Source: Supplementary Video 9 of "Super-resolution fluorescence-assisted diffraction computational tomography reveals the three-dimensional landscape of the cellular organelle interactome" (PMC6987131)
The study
The authors build a microscope that alternates label-free 3D optical diffraction tomography (ODT), which maps refractive index, with 2D super-resolution fluorescence imaging (Hessian SIM), and use it to follow organelles in live cultured cells.

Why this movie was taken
It follows one live COS-7 cell (monkey kidney line) expressing H2B-EGFP, a histone marker of chromosomes, imaged repeatedly with both methods. Left panel: H2B-EGFP fluorescence (SIM), grey. Middle: ODT of the same field; brighter means higher refractive index (scale bar Δn -0.013 to 0.027). Right: overlay, H2B-EGFP in red on ODT in grey. Each ODT acquisition takes 1.22 s and each SIM acquisition 0.27 s, followed by a listed 3.51 s pause; the interval between movie frames is not certain. The printed clock (read as h:min:s) runs from 00:00:00 to 01:23:00 in the usable frames. Scale bar 5 µm.

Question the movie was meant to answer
What do the chromosomes and the rest of the cell do over time while the cell is imaged with both fluorescence and ODT?

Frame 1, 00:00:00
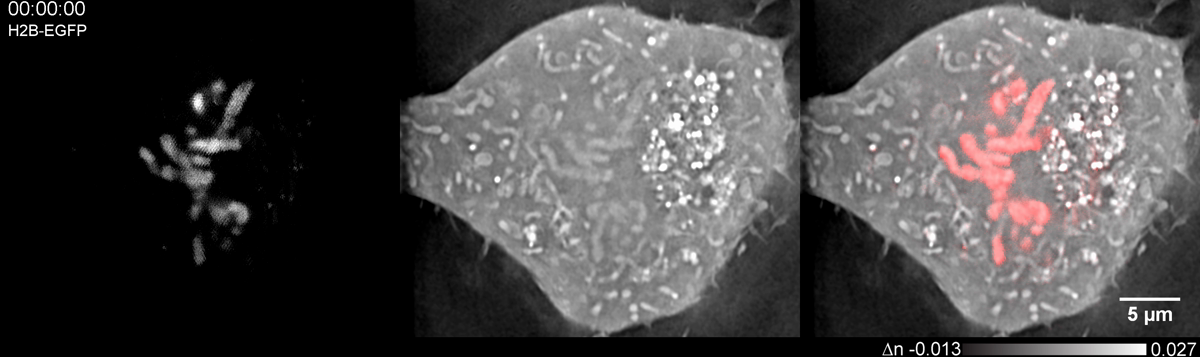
This COS-7 cell is in early mitosis, most likely prometaphase: its chromatin is packed into separate rods and no nuclear envelope is visible around them. H2B-EGFP, built into nucleosomes, marks the chromosomes as thick, bent arms in an irregular band across the cell middle, with several arms pointing outward rather than packed into a tight metaphase plate. The same arms appear faintly in the refractive index map, because condensed chromatin is only slightly denser than the surrounding cytoplasm.

Normally, spindle microtubules capture kinetochores and bring chromosomes to the equator. The spindle checkpoint delays anaphase until all are attached; then cohesin is cleaved, sister chromatids separate and the cell divides. The spindle is unlabelled here, so its state must be inferred from chromosome positions.

Around the chromosomes lie short, worm-like bodies, probably mitochondria, scattered through the cytoplasm. Very dense round granules, probably lipid droplets with some lysosomes, are crowded on one side of the chromosomes, perhaps near a spindle pole. The cell remains broad, with thin protrusions or retraction fibres at its edge, so rounding looks incomplete.

The movie will test whether this cell aligns and separates its chromosomes under repeated imaging, or stalls, as light damage can cause.

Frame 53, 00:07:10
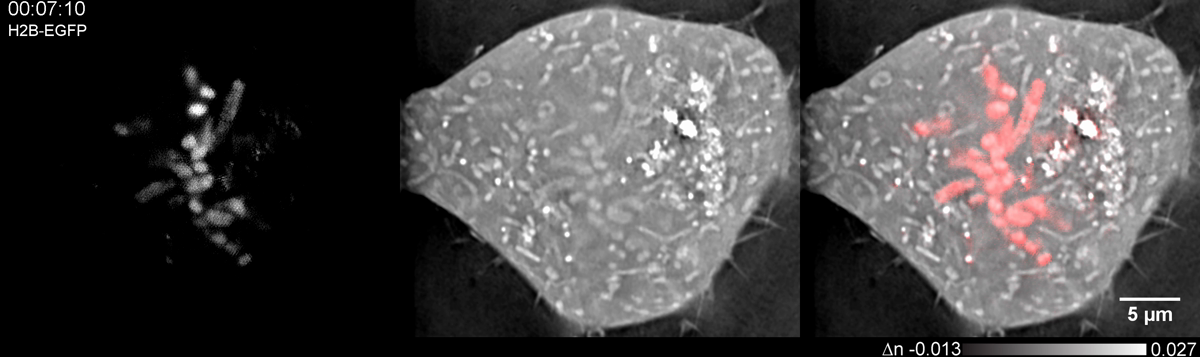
The cell is ordering its chromosomes into a row without yet tightening them: over seven minutes short, rounded H2B-EGFP segments come to sit stacked along a core while longer arms splay to the sides, but the signal stays as broad across the row and becomes about a tenth longer along it. Kinetochores lining up on spindle microtubules while flexible arms trail would look like this, so early congression is plausible; chromosomes tilting through the thin SIM layer could also contribute. Sister chromatids have not separated. One chromosome lies well off the row on the side away from the granules, first faint at about 5 min and clear by 6-7 min; it may be unaligned, or have moved into the SIM focal plane. If its kinetochores lack proper attachment, it could keep the checkpoint active.

The dense granules also reorganise. From about 2 min some clump into a very high-index aggregate, and the rest thin out beside the chromosomes. Lipid droplets or lysosomes clustering together, perhaps gathered by motors, is plausible; light stress cannot be excluded. The cell outline barely changes, so further rounding is not evident.

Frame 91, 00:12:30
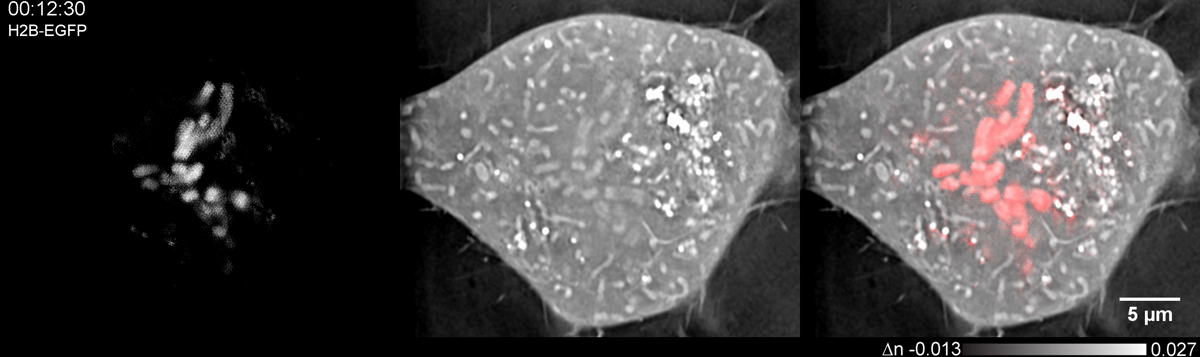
The cell is still in prometaphase and draws its chromosomes closer together, then slows. By about 9 min the H2B-EGFP-marked bodies beyond one end of the row have moved in against it, and the whole set becomes about a fifth shorter, as expected if microtubules are pulling kinetochores inward. After that the arrangement shifts only slightly: a few arms swing or shorten in view, while the long arm at that end and a pair on the side away from the granules still stick out. No sister chromatids separate, so the spindle checkpoint is probably still holding back anaphase.

The outlying chromosome is brightest near 8:20 and fades by about 9 min without visibly joining the row. It more likely left the thin SIM plane than congressed, so whether it is attached remains open.

Some dense granules loosen and spread toward the chromosomes, while the largest aggregate holds and resolves into two clumps, so dispersal and clustering go on side by side. Mitochondria remain scattered, short bodies, and the cell is still broad. A slow prometaphase and light-induced delay both remain possible.

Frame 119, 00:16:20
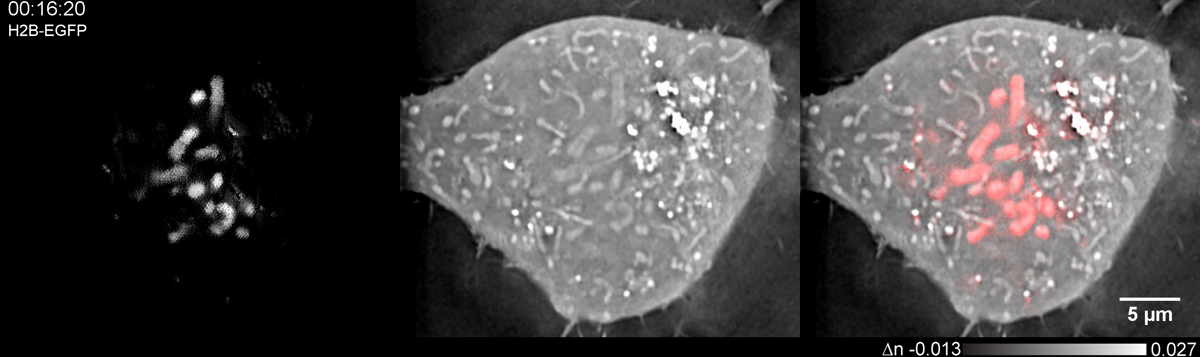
The cell is still in prometaphase, and the gaps that open in its chromosome row probably reflect a different depth being imaged rather than chromosomes losing their places. Until about 13:40 the row barely changes. From about 14:20 gaps appear between the H2B-EGFP-marked bodies, and by 16:20 most stand alone, with a curved chromosome sharply resolved and more bodies visible at the lower end. Two matching sets moving apart would mark anaphase; these gaps open in several directions and do not pair.

The rest of the cell changes in step: the granule field thins, more mitochondria appear elongated, fine protrusions show along the lower edges, and the outline draws in by about 3% over the same few minutes. The long arm also loses its inner part and the pair opposite the granules fades. One slow sinking of the imaged layer toward the adherent surface explains all of this more simply than separate events. A tilting spindle or some real loosening cannot be excluded, and no plate has formed, so the checkpoint is probably still active.

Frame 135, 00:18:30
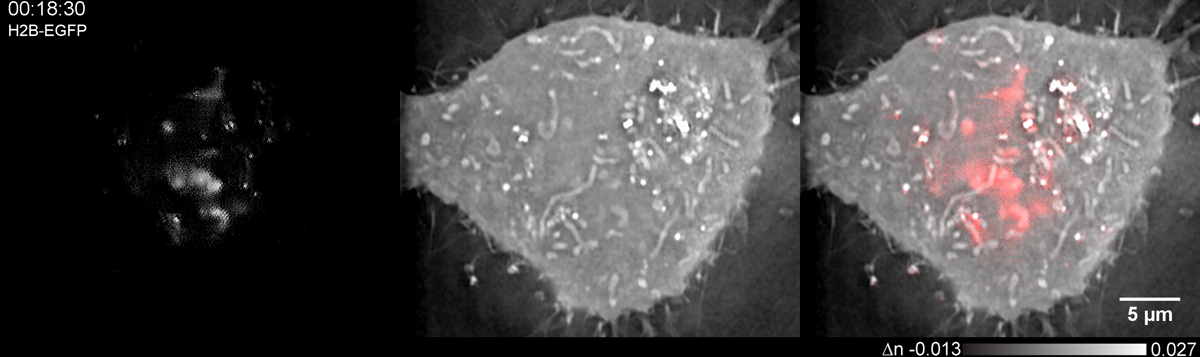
The cell stays in prometaphase, and in the layer now imaged its chromosome arms shift only locally, with no sister sets separating. Until 18:10 an oval body moves against its round neighbour by 17:50, while the bent arm nearby shortens in view. Small, unpaired movements like these fit chromosomes being tugged on a spindle that has not aligned them, so the checkpoint is probably still on.

The H2B-EGFP blur at 18:30 is probably not decondensation. It appears within about 20 s, and the curved chromosome and touching bodies remain where they were. At the same moment the granules thin out, long thread-like mitochondria appear, and fine protrusions or retraction fibres sharpen around the edge, so the imaged layer has probably moved, perhaps toward the coverslip. The cell therefore seems to keep longer mitochondria and an adherent fringe in this layer. Sudden mitochondrial fusion or new protrusion is much less likely.

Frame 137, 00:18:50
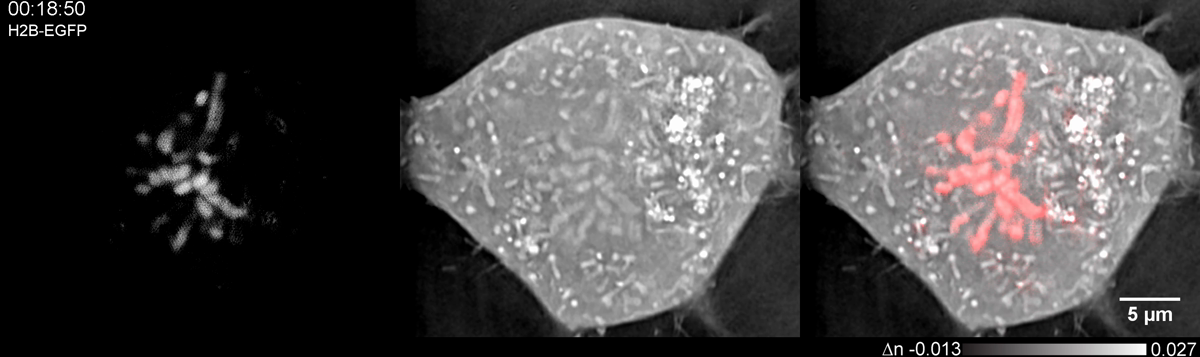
The cell is still in prometaphase, with a connected chromosome mass and no separated sister sets. At 18:40 the H2B-EGFP-marked bodies abruptly reappear as a dense core with arms fanning outward, and the refractive index map shows the same bent rods. Chromosomes could not regroup this completely in 10 s. A fuller granule field, short mitochondria and a smooth cell edge return together with them, so the imaged layer has almost certainly been reset higher in the cell.

This layer need not match the one seen in the first minutes: the densest granule clumps present until 18:20 are replaced by a different cluster, and broad processes now join the cell edge near a neighbour. The fan of arms may therefore have been there earlier but out of plane, and how much the chromosomes have really moved since about 12:30 cannot be told.

Kinetochores are probably gathered in the core while arms trail outward, but a flat metaphase plate is not visible. Between 18:40 and 18:50 the chromosomes hardly move, while small organelles nearby shift slightly. The spindle checkpoint is probably still delaying anaphase; slow alignment or light-induced delay both remain possible.

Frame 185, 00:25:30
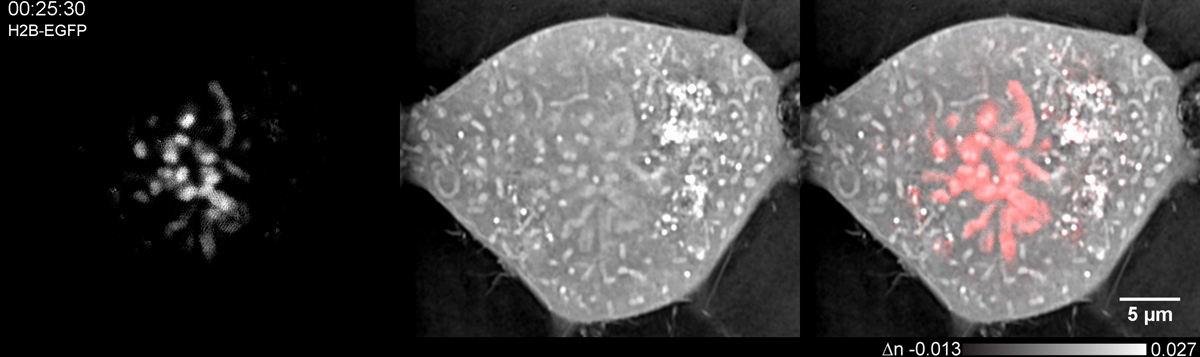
The cell is still in prometaphase, but its chromosomes are regrouping into a rosette. The oval H2B-EGFP body near the long arm moves about 1-2 µm inward, mostly by 22:10. The other bodies on that side then close on the core, and by 25:30 rounded segments surround small gaps while arms radiate outward. Such rosettes form in other mammalian cells when chromosomes gather around the spindle, with arms pushed outward by microtubules and chromokinesins. If so, this spindle is probably viewed partly end-on, so the row seen earlier need not have been an edge-on plate, and the granules need not mark a pole.

The long arm swings and curves late, suggesting that its chromosome is still being repositioned. No sister sets separate, so the checkpoint is probably still active.

The dense granules thin between two clusters, perhaps through transport or a small focus change. The cell's lower edges bulge slightly, hinting at modest rounding, although it remains attached and broad. Slow alignment and light-induced delay both remain possible.

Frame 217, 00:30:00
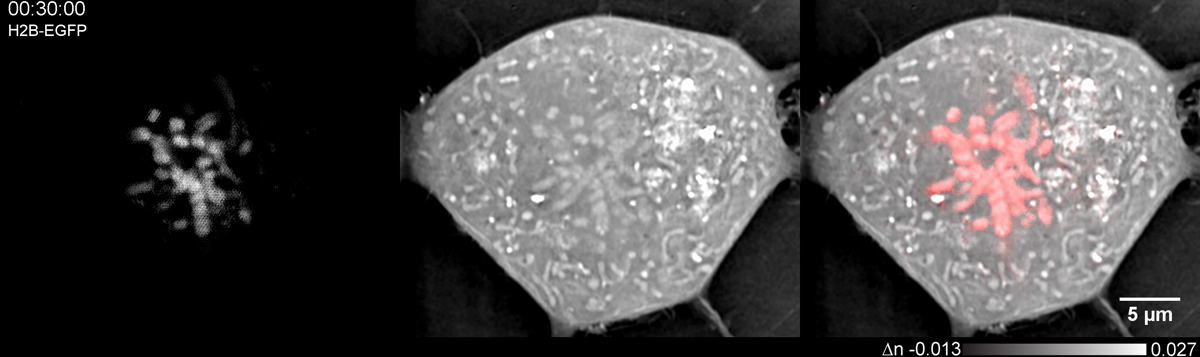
The cell is still in prometaphase, and its rosette has become better defined: rounded H2B-EGFP segments now form a nearly closed ring around a chromatin-free centre, with arms radiating outward. The opening is clear by 27:00 and persists, somewhat narrower, to 30:00, so it is more than flicker. A ring alone does not settle the spindle's shape. In HeLa cells, prometaphase rosettes form a crescent around separated centrosomes, chromosomes later ring the equator of a bipolar spindle, and a closed circle surrounds unseparated centrosomes in a monopolar one (PMC5832872). An end-on equatorial ring and a monopolar spindle both fit. No sister sets separate, so the checkpoint is probably still holding.

Not every change is chromosome movement. The long arm fades from about 27:00, while a thick arm opposite it becomes continuous with the core by 28:30. Over the same minutes the thick processes that tether the cell edge sharpen, whereas the fine fringe and thinned granules of the 18:30 layer do not return, so the imaged layer has probably risen rather than sunk. The long arm may simply have left the plane.

Some granules form compact, very dense clumps, including one beside the chromosomes on the side away from the main field; clustering is plausible, its cause uncertain.

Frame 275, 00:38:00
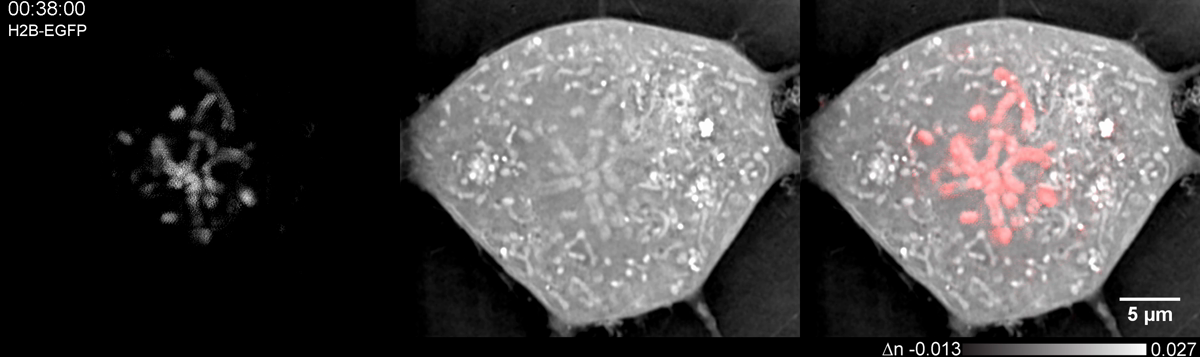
The cell is still in prometaphase, now with its chromosomes in a looser star. The ring of H2B-EGFP segments opens by 31:20, and by 38:00 the refractive index map shows arms converging on a chromatin-filled centre below the former opening. The notion of a stable, nearly closed ring is therefore weakened; radial organisation remains, but could reflect either a bipolar spindle seen end-on or a monopolar one.

The long arm's return by 31:20 supports its having left the plane. Small bodies on the side away from the main granule field separate outward by 32:40, then stay apart, while branching arms on the granule side join up with the core after 36:40. Arms are probably swinging and tilting through the thin SIM layer. No paired sets separate. Such a long prometaphase makes a checkpoint delay likelier, though not its cause.

The main granule field thins as a compact dense body becomes prominent by 35:20, and granules also gather on the opposite side, probably through transport or clustering.

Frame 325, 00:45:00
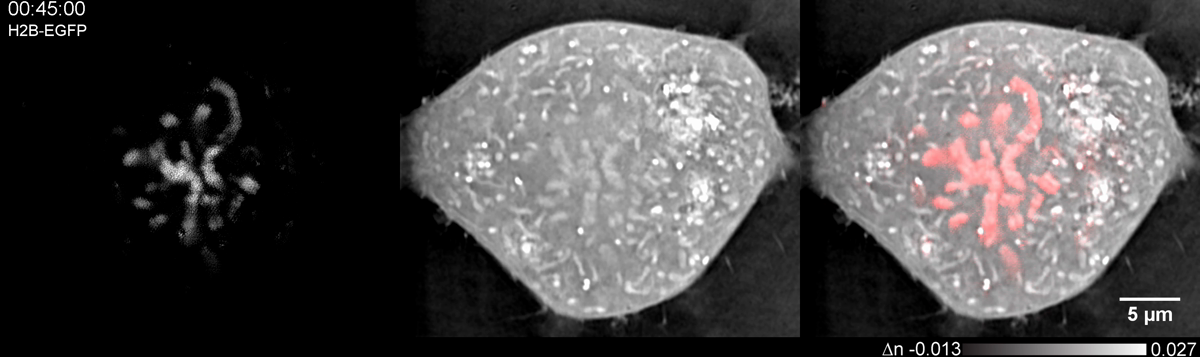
The cell is still in prometaphase after 45 minutes, rearranging its chromosome star without forming a plate. The branching H2B-EGFP arms on the granule side break up in view by 40:20, while by 42:40 a longer, straighter core runs toward the lower arms. A narrow cleft then separates this core from a bent arm beside it. The two sides do not match or move apart, so this is not anaphase; neighbouring chromosomes are probably turning or tilting on the spindle.

The long arm's inner end appears to meet the core by 45:00. A body beyond the opposite arms, visible from 39:10, stays peripheral; it could be a trailing arm or a poorly attached chromosome that helps keep the checkpoint active.

The cell's lower edges turn from nearly straight to convex and a thick fibre is lost by 42:40, suggesting further rounding, although the abrupt change leaves a focus shift possible. The compact dense body is also gone by then, with several smaller clumps in the granule field, so it may have dispersed or left the layer.

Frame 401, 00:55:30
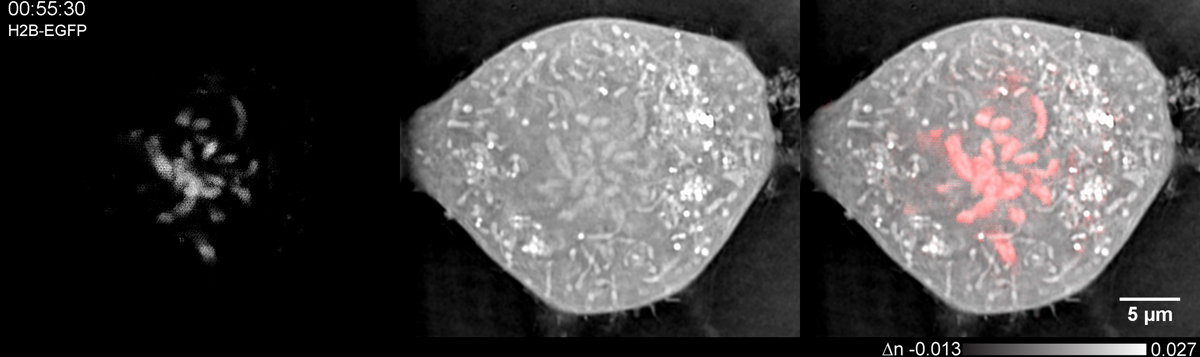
The cell is still in prometaphase at 55 minutes, turning its chromosomes into a fuller rosette rather than a plate. On the granule side, the bent arm and nearby H2B-EGFP bodies give way between 50:10 and 53:40 to a fan of short arms pointing at the core. By 55:30 the core is a compact mass with arms around much of it, and the refractive index map shows the same pattern. Kinetochores probably cluster centrally while arms are pushed outward, but an end-on bipolar spindle and a monopolar one remain indistinguishable. No matching sister sets separate, so checkpoint delay remains the likeliest reading.

A lower chromosome appears joined to the core around 48:30, then lies apart from 52:00; touching or overlap explains this better than lasting congression. The small body opposite the granules is lost by 53:40, perhaps out of plane. The long arm's fading and return, with longer mitochondria late on, again suggests shifting depth.

Granules gather into a compact clump from about 46:50; it roughly doubles in area to nearly 2 µm² by 48:30 and is still present, only slightly smaller and more lobed, at 55:30. Clustering therefore lasts for minutes here, though what drives it is unknown.

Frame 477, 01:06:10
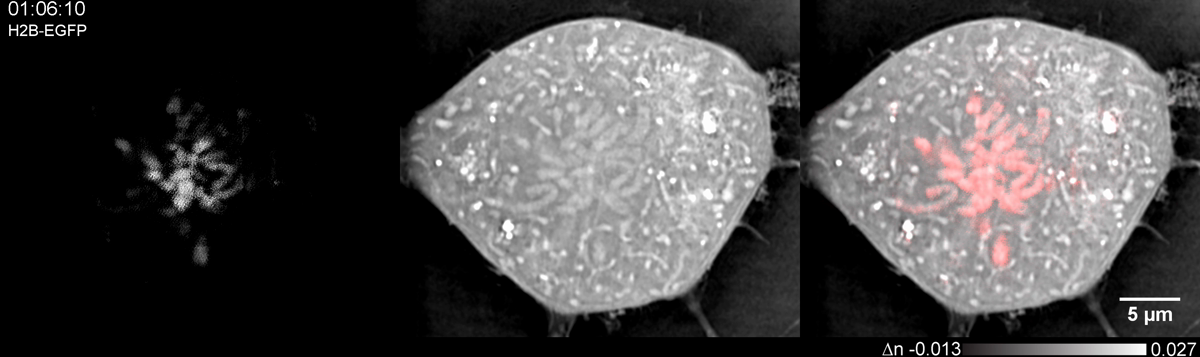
The cell remains in prometaphase at 66 minutes, holding its chromosomes in a persistent radial star. The H2B-EGFP-marked arms fill in around the core by 57:20, then mostly bend and swing: one on the granule side folds into an open hairpin by 1:02:40, while the core becomes denser below it, and a long, thin arm stays faintly stretched out on the side away from the granules. Kinetochores are probably held centrally while flexible arms are pushed outward, but the filled centre still does not distinguish an end-on bipolar spindle from a monopolar one.

The lower chromosome stays apart throughout, despite hazy signal between it and the core, so it could be sustaining the checkpoint. No matching sister sets separate. A stall is increasingly likely; light damage remains an unproven cause.

The early filling partly reflects a depth change, since the long arm disappears, mitochondria look shorter and thick edge fibres return. The cell's visible footprint stays near 525 µm² and does not regain its 45-minute size, so a modest retraction of the edge appears real. Granules still gather into compact clumps on both sides, while a fine, mesh-like texture of uncertain identity occupies the main granule region.

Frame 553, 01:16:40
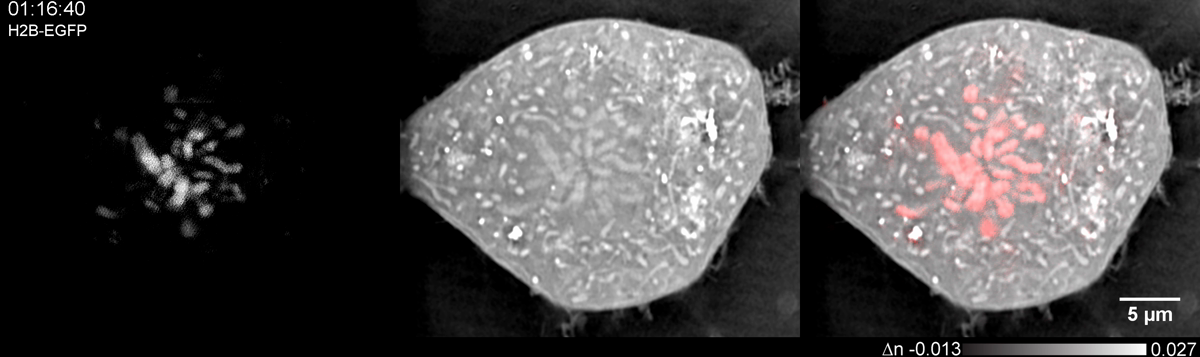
The cell is still in prometaphase at nearly 77 minutes, opening its packed star into a looser rosette. By 1:09:30 the hairpin on the granule side gives way to separate H2B-EGFP-marked arms, and a narrow chromatin-poor centre appears. This pattern then largely persists, and the refractive index map shows the same radiating rods. Centromeres probably still face the centre with their arms outward, but a recurring gap alone cannot separate an end-on bipolar spindle from a monopolar one.

Opposite the granules, a short arm fills in by 1:11:20 into a thick bar against the core, probably by tilting into the plane or overlapping a neighbour. The lower chromosome fades by 1:13:10 without visibly reaching the core; the rounded body nearer the core was already separate, so congression is not shown. No matching sister sets separate, so checkpoint delay remains likely, its cause unproven.

Granules coarsen into dense clumps from about 1:11:20, consistent with clustering. Thick edge fibres vanish by 1:09:30 and longer mitochondria appear late, so depth shifts may contribute.

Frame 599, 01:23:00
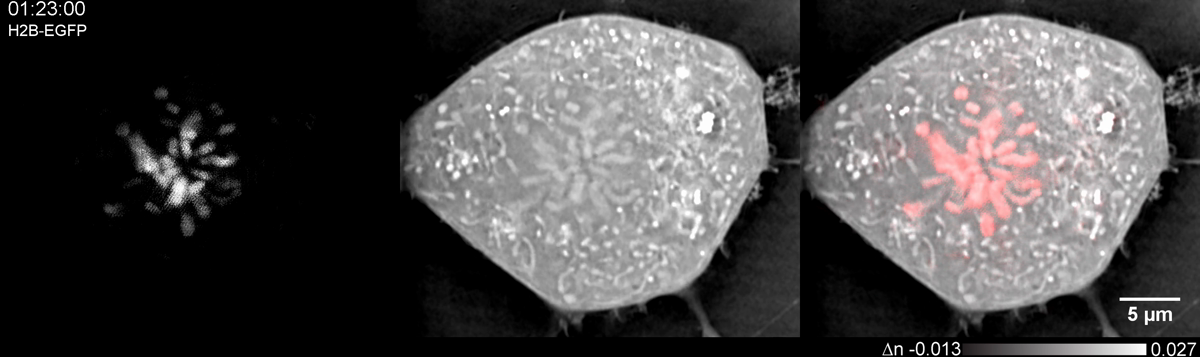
The cell ends the movie still in prometaphase at 83 minutes, its rosette holding while individual arms shift. On the granule side, a wavy H2B-EGFP-marked arm becomes a straighter spoke by 1:22:00, while the curved arm below it fades to a faint loop, probably by tilting out of the SIM plane. The chromatin-poor centre persists in both channels, which supports centromeres facing inward with arms held outward. Small bodies opposite the granules also stay apart from the core, and some could be unattached chromosomes sustaining the checkpoint.

With no plate and no sister separation, a prolonged mitotic delay is the best reading: many cultured mammalian cells reach anaphase in well under an hour. A monopolar spindle, attachment errors or light damage could explain it; without a spindle marker or unimaged control, the movie cannot decide.

The main granule clump rounds into a compact dense body from about 1:21:00, suggesting tighter clustering, while the surrounding granules thin late on. Thick edge fibres return as well, so a depth shift may contribute.

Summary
In dividing cells, spindle microtubules capture kinetochores and gather chromosomes at the equator, and the checkpoint blocks sister separation until all are attached. This COS-7 cell began in prometaphase, with H2B-EGFP-marked chromosomes condensed into bent arms in a ragged band (00:00:00). The band became an ordered row by 00:07:10 and shortened by about a fifth by 00:12:30, but no plate formed. The scatter from about 00:14:20 was probably mostly focus drift, because the chromosomes abruptly reappeared as one mass with fanning arms at 00:18:40. The radial arrangement then persisted: a rosette with an open centre by 00:27:00–00:30:00, a filled star by 00:38:00–00:55:30, and a looser rosette from 01:09:30 to 01:23:00. The chromosome set in view also grew rounder, from about 1.5 times longer than wide at 19 minutes to nearly equal by 72 minutes. Individual arms swung and bent while some bodies stayed peripheral. Sister sets never visibly separated, so the checkpoint probably stayed active, although the spindle was unlabelled. Mitochondria remained scattered, dense granule clumps formed, persisted for minutes and changed shape, and the cell stayed broad and attached while its visible footprint shrank by about 8% after 00:19:10.

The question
The movie answers this partly. Over 83 minutes the chromosomes stay condensed and are seen first as a ragged band (00:00:00), later as a radial rosette (00:30:00, 00:55:30, 01:23:00), without a visible plate or anaphase. The rest of the cell survives and keeps rearranging: granules regroup, the outline retracts modestly and division never begins. Both channels show the radiating arms, so the rosette is not a fluorescence artefact. Depth shifts make some apparent chromosome and mitochondrial changes unreliable. The largest, at 00:18:40, exposed the fan of arms at once, so part of the band-to-rosette change may be a change of layer. H2B-EGFP ends about as bright as it began, so there is no net bleaching, but that does not exclude light damage. The movie cannot show whether imaging caused the delay, because there is no unimaged control, or whether the cell would eventually have divided.

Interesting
First, the chromosomes hold a rosette instead of building a plate. In HeLa cells, prometaphase rosettes are crescents that can become a plate within about 24 minutes of envelope breakdown, whereas chromosomes around unseparated centrosomes form a closed circle (PMC5832872). A radial star lasting over an hour therefore makes a monopolar spindle a serious candidate, though a stalled bipolar spindle seen end-on is not excluded. Strong blue light lengthens mitosis, slows chromosome alignment and delays centrosome separation in RPE1 cells, which normally segregate chromosomes about 20 minutes after envelope breakdown (PMC10620154). Here the envelope had already gone when the movie began, so a centrosome defect would have had to arise earlier. I am confident of the radial pattern but not of its cause. Tubulin, centrosome and kinetochore markers with full 3D stacks would separate these, and Mad2 or BubR1 staining would test checkpoint activity. Varying light dose against unimaged cells would test photodamage.

Second, scattered dense granules gather into compact clumps, ending beside one very dense body (01:23:00). In the same paper's dye recordings, the densest granules carry the lipid droplet dye and lysosomes look less dense, so these are probably mainly lipid droplets. They may cluster through motors, fuse, or respond to light stress. Clumps are certain, but in one layer a lasting trend and the mechanism are not. Lipid and lysosome dyes in a mitotic cell, dynein inhibition and light-dose controls would help.

Third, the cell rounds little during a long prometaphase: its edge retracts slowly but it stays broad. Its adhesions may persist or its cortex may tense too weakly, which could hinder spindle assembly. I am moderately sure, since cell height is not shown. Full-volume ODT with paxillin and myosin II markers could test this.

